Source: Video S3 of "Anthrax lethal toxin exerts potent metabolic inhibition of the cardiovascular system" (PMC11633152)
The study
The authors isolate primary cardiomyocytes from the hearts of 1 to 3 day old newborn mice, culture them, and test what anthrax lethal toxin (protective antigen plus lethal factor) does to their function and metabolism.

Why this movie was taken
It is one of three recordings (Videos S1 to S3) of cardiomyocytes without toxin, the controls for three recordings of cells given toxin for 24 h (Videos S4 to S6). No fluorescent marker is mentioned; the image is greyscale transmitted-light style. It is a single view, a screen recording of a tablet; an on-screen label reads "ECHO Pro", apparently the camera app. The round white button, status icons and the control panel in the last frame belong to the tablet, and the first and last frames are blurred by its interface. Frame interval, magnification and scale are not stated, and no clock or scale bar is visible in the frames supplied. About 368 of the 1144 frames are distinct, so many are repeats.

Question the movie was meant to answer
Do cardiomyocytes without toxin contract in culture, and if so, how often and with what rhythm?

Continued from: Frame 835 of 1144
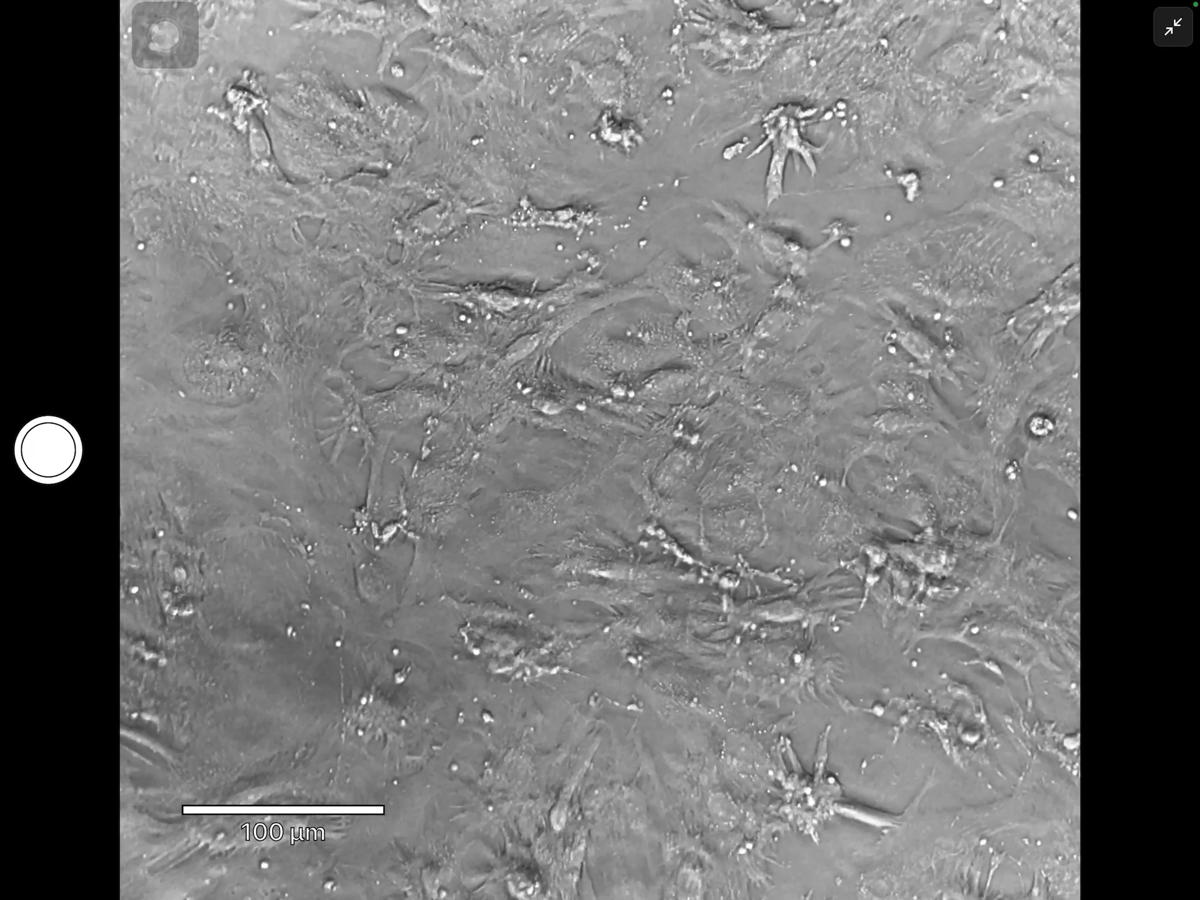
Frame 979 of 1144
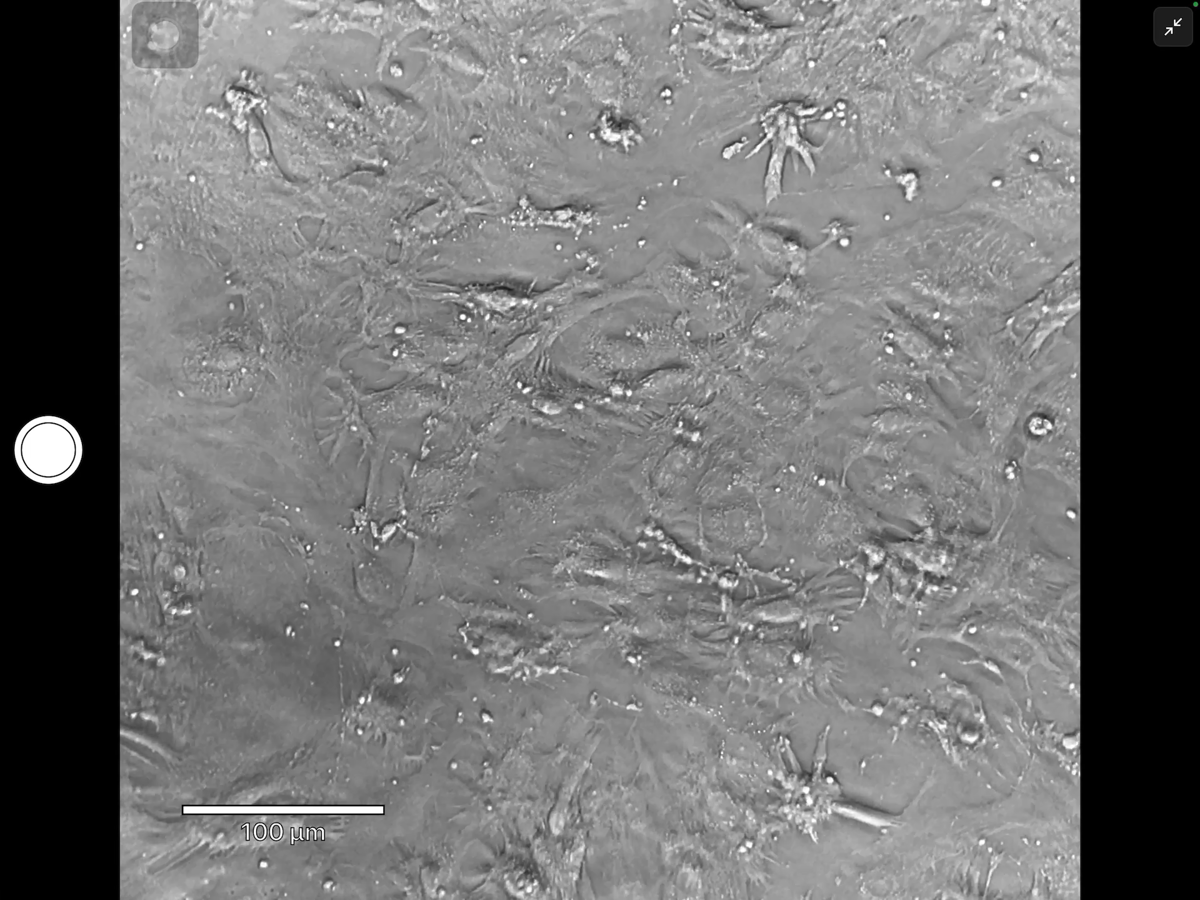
The sheet keeps its regular beat: the folded granular cell contracts nine more times in this interval, and the current frame finds it still shortened, just before it relengthens. The spacing remains about 16.7 frames, so rhythm and amplitude are steady late in the recording as well.

The near-identity of widely separated views hides this, because each contraction displaces structures by only one or two micrometres and is fully undone. The bright knot below the comb-ridged central cell also shifts slightly with the beat, which suits a rounded cell or debris riding on contracting muscle. The fan-shaped cell moves by about 0.2 µm in time with the others, so it is probably a flat, non-muscle cell being tugged rather than one beating on its own.

No cell stays shortened from beat to beat. Sustained calcium overload or rigor from lack of ATP would be expected to leave muscle cells short, so repeated full relaxation is direct support for cells that clear calcium and release their cross-bridges in time.

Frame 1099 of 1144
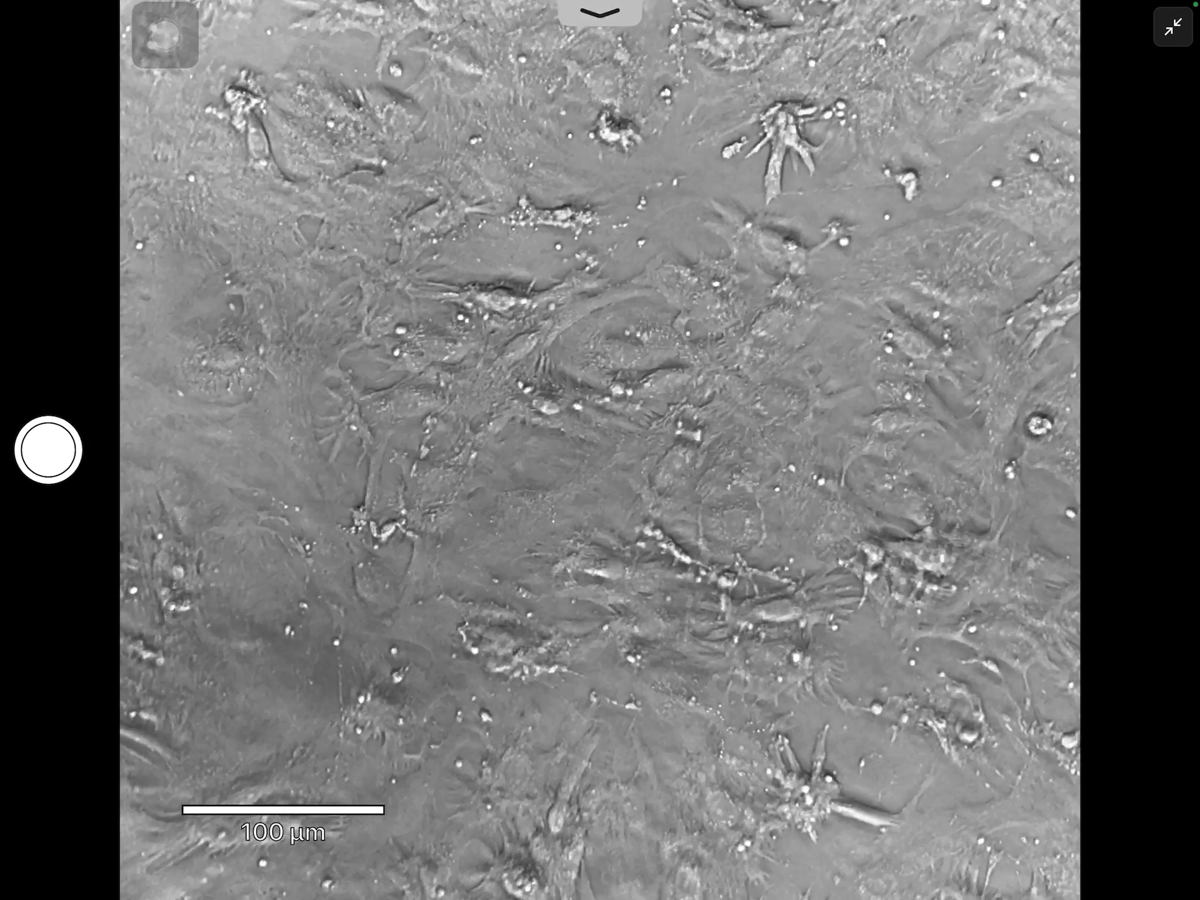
The sheet is still beating as the clear view nears its end. The folded granular cell starts about seven contractions in this interval, and the last has just drawn its bead inward in the current frame. The first few keep the spacing of about 17 frames; after about frame 1070 the movement becomes harder to follow and one cycle looks longer. The image texture is also unsteady by then, so this is weak evidence for a change in the cells' own rhythm.

The bright knot below the comb-ridged central cell is not undergoing a single lasting change. It has been looser and more compact at different moments of the beat, and its two-ended form here fits passive reshaping by the muscle around it.

The sheet remains attached, with contacts preserved and no rounding. Contraction and relaxation thus continue to the last sharp frames without a visible loss of travel that could be separated from the poorer image, which is what cells with intact calcium handling and ATP supply would do.

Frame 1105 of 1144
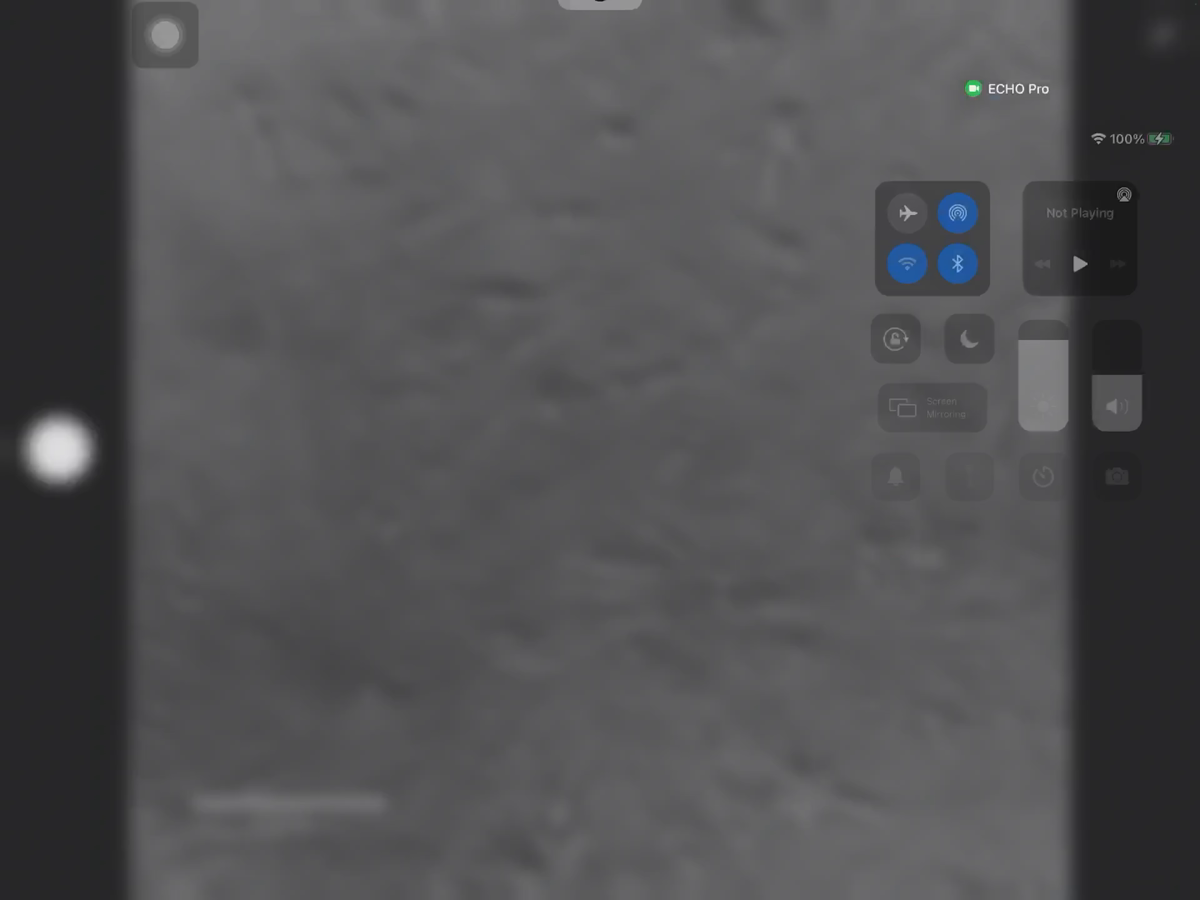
The sheet is still spread, attached and in contact when it is last seen clearly, and the folded granular cell is in a contracted phase, with its bead still drawn in over the last sharp frames. The tablet's interface then hides the cells, so the fading of their outlines is not detachment, relaxation or a halt in beating.

Without toxin, these cells have therefore both beaten and kept their attachments throughout the clear part of the recording, with each shortening undone before the next. Repeated relaxation to the same length means that calcium was being cleared and myosin released from actin beat after beat, which needs ATP. Not every cell in the sheet need be muscle; flat cells that move by only a fraction of a micrometre could be fibroblasts carried by the beat. The end of the record comes in mid-beat and sets no limit on how long the rhythm would have lasted.

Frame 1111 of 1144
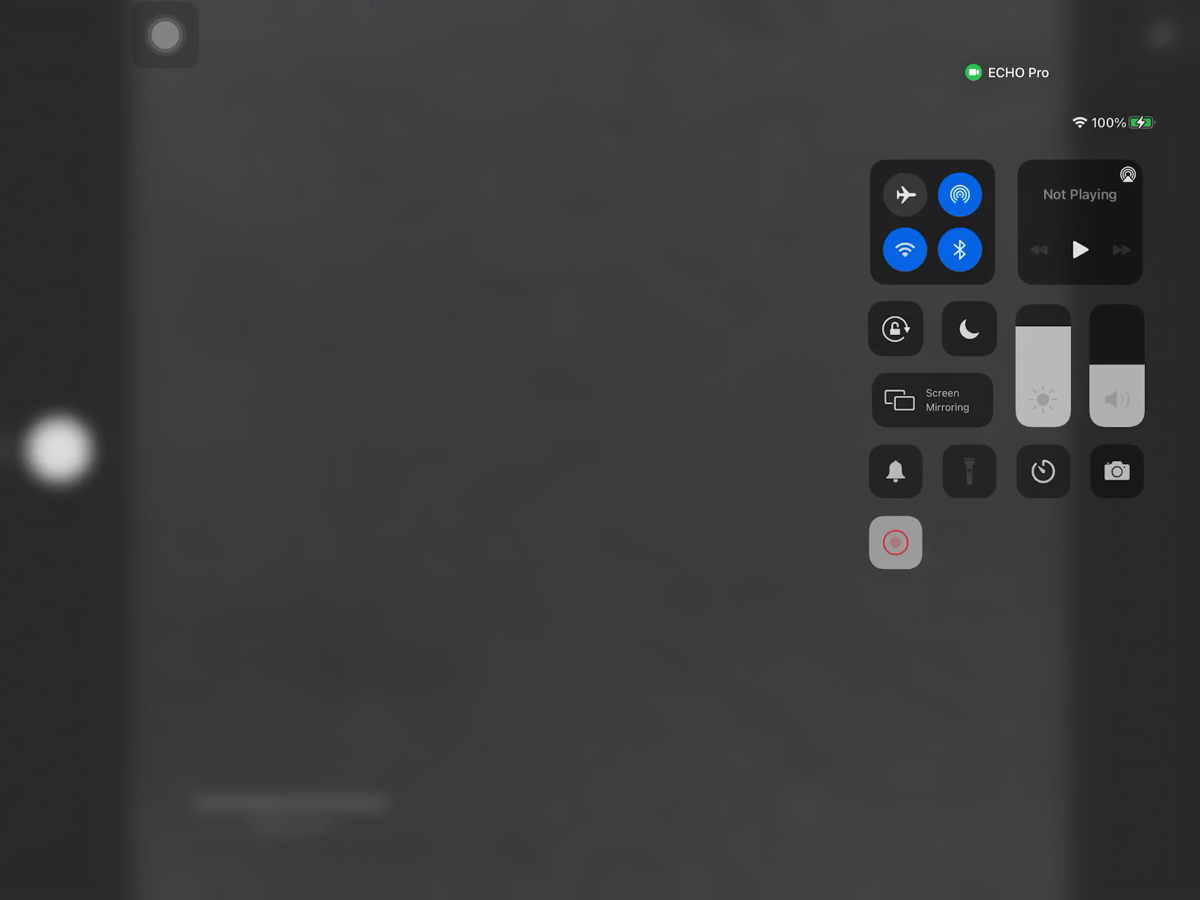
The cardiomyocytes can no longer be followed. The tablet's panel blurs and dims the view until only faint shading from the sheet remains, so its fading says nothing about contraction, relaxation, adhesion or survival. A muscle cell's shortening of one or two micrometres is lost in this blur. Because the cells were beating when last seen, they probably still are, but that is inference.

The record button now showing suggests that the operator is ending the recording, so the observation stops for a practical reason, not because the cells changed. What stands for this toxin-free control is the state last seen clearly: a spread, attached sheet that contracts in a repeated, even rhythm and relaxes fully between beats. Rate per minute is still missing, because the frame interval is not known.

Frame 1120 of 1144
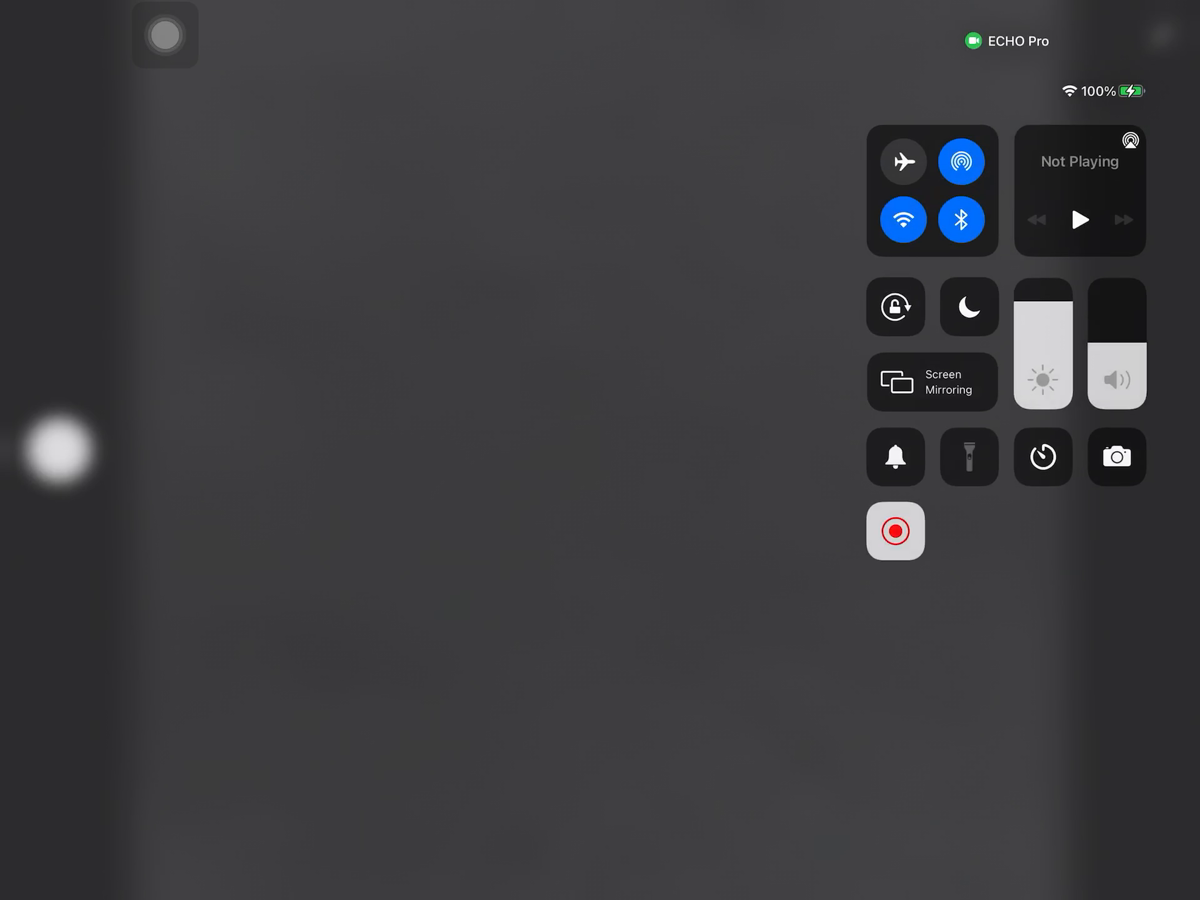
The cardiomyocytes give no readable sign of their state over this interval, because the tablet's blur now hides even the faint shading left at frame 1111. The scale bar fades at the same pace as the cells, so this loss is optical and does not report detachment, relaxation or death.

Nothing seen before the blur suggests that calcium cycling or ATP supply was failing: the cells were still contracting and returning to length. The evidence from this toxin-free control therefore stays where it was, an attached sheet with an even beat shared by many of its cells. Rhythm could be read in frames; a rate in beats per minute would need the true frame interval.

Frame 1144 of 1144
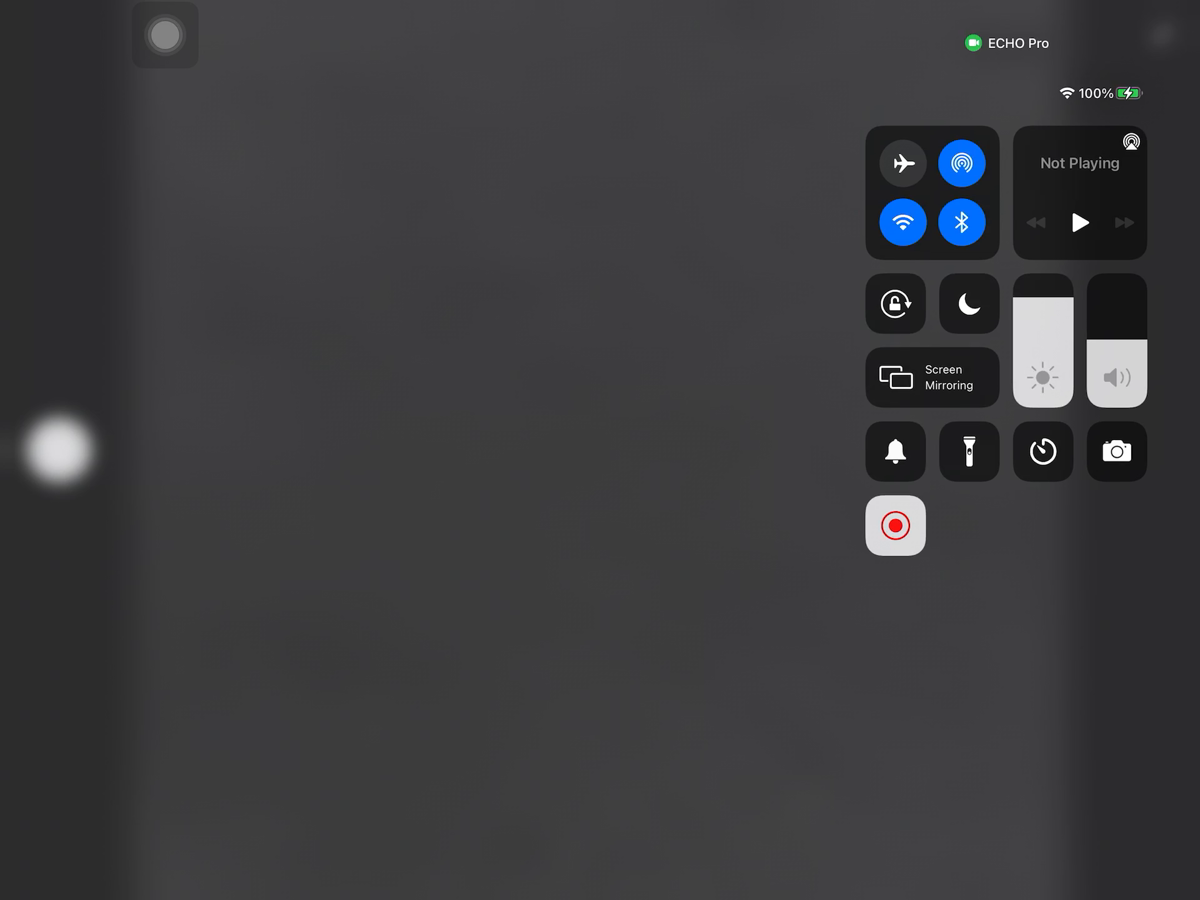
The heart cells show no readable activity in this last interval. The blurred background stays uniform to the end, and the live camera view may have stopped, since the tablet's torch control becomes available. This stillness therefore cannot be taken as a pause in beating, and it says nothing about calcium handling or survival.

This toxin-free control closes with the last clearly seen state, an attached, mostly continuous sheet that was still contracting. Its cells shortened and relaxed many times at nearly even spacing, and many moved with the same period, so gap-junction coupling is likely though not seen. If lethal toxin weakens or disorders contraction, this is the pattern against which to judge it: regular beats, full relaxation after each, and a steady order between cells. Comparing rates would still need the true frame interval of each recording.

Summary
In culture, neonatal heart muscle cells can beat without nerves: spontaneous depolarisation admits calcium, sarcoplasmic stores release more, and myosin shortens the cell until calcium is cleared. Gap junctions can spread each beat, and mitochondrial ATP pays for both contraction and relaxation. In other neonatal mouse cultures, most attached cardiomyocytes beat [PMC11625229]. Here, interface blur and then overexposure hide most cells until frame 70. An attached, nearly continuous sheet then appears, probably muscle cells mixed with fibroblasts, and it beats for as long as it can be seen. The clearest cell, a granular one with a dark fold, draws a bead about 2 µm inward and releases it about 57 times between frames 76 and 1099. From frame 300 to 1000 its beats come every 16.7 frames, with a spread of about 0.5 frame. Cells across the sheet share this period, some with a small, steady lag. Before frame 300 there are two slower stretches of about 33 frames per beat. Shortening and relaxation stretch alike there, and the sister control recordings also slow early, so recording timing is the likelier cause. The sheet keeps its attachments and relaxes after each beat until the interface hides it after frame 1101.

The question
Yes: cells without toxin contract, repeatedly and regularly. The same bead and granules move in and out in consecutive frames while beads on thin areas stay put, which rules out drift and compression. The interval varies by about 3%, part of which comes from the sampling, and after about frame 1070 the beat is harder to read. How often per minute is unanswered, because the frame interval is not stated. Many cells are in step, so coupling is likely, but no junction or electrical signal is seen. Which position is the shortened one is inferred from the bead being drawn into the cell and the folds deepening.

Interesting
First, the beat is shared but not uniform. A cell near the lower edge trails the folded cell by roughly a tenth of a cycle, structures near the centre move twice per cycle, and granular cells on one side move less regularly. This could reflect conduction delays, opposing pulls from neighbours or weak coupling. Confidence is high for the shared period and moderate for the lag, low for the cause. Calcium imaging with connexin 43 staining of the same field would test it.

Second, flat cells such as the fan-shaped one move only about 0.2 µm, in time with the beat. They are probably fibroblasts tugged by muscle. Confidence is moderate for the motion and low for identity. Troponin and vimentin staining, with calcium imaging to show which cells are excited, would separate active from passive movement.

Third, the two stout-armed bodies keep their arms in place, but their cores rock by about half a micrometre with the beat. They could be retracted dying cells or weakly contracting myocytes, a possible source of baseline damage in toxin comparisons. Viability dye, troponin staining and electrical pacing would distinguish these. In freshly isolated adult mouse heart cells, lethal toxin reduced peak shortening and slowed it at higher doses [PMC2954163], so shortening distance is worth measuring alongside rhythm.

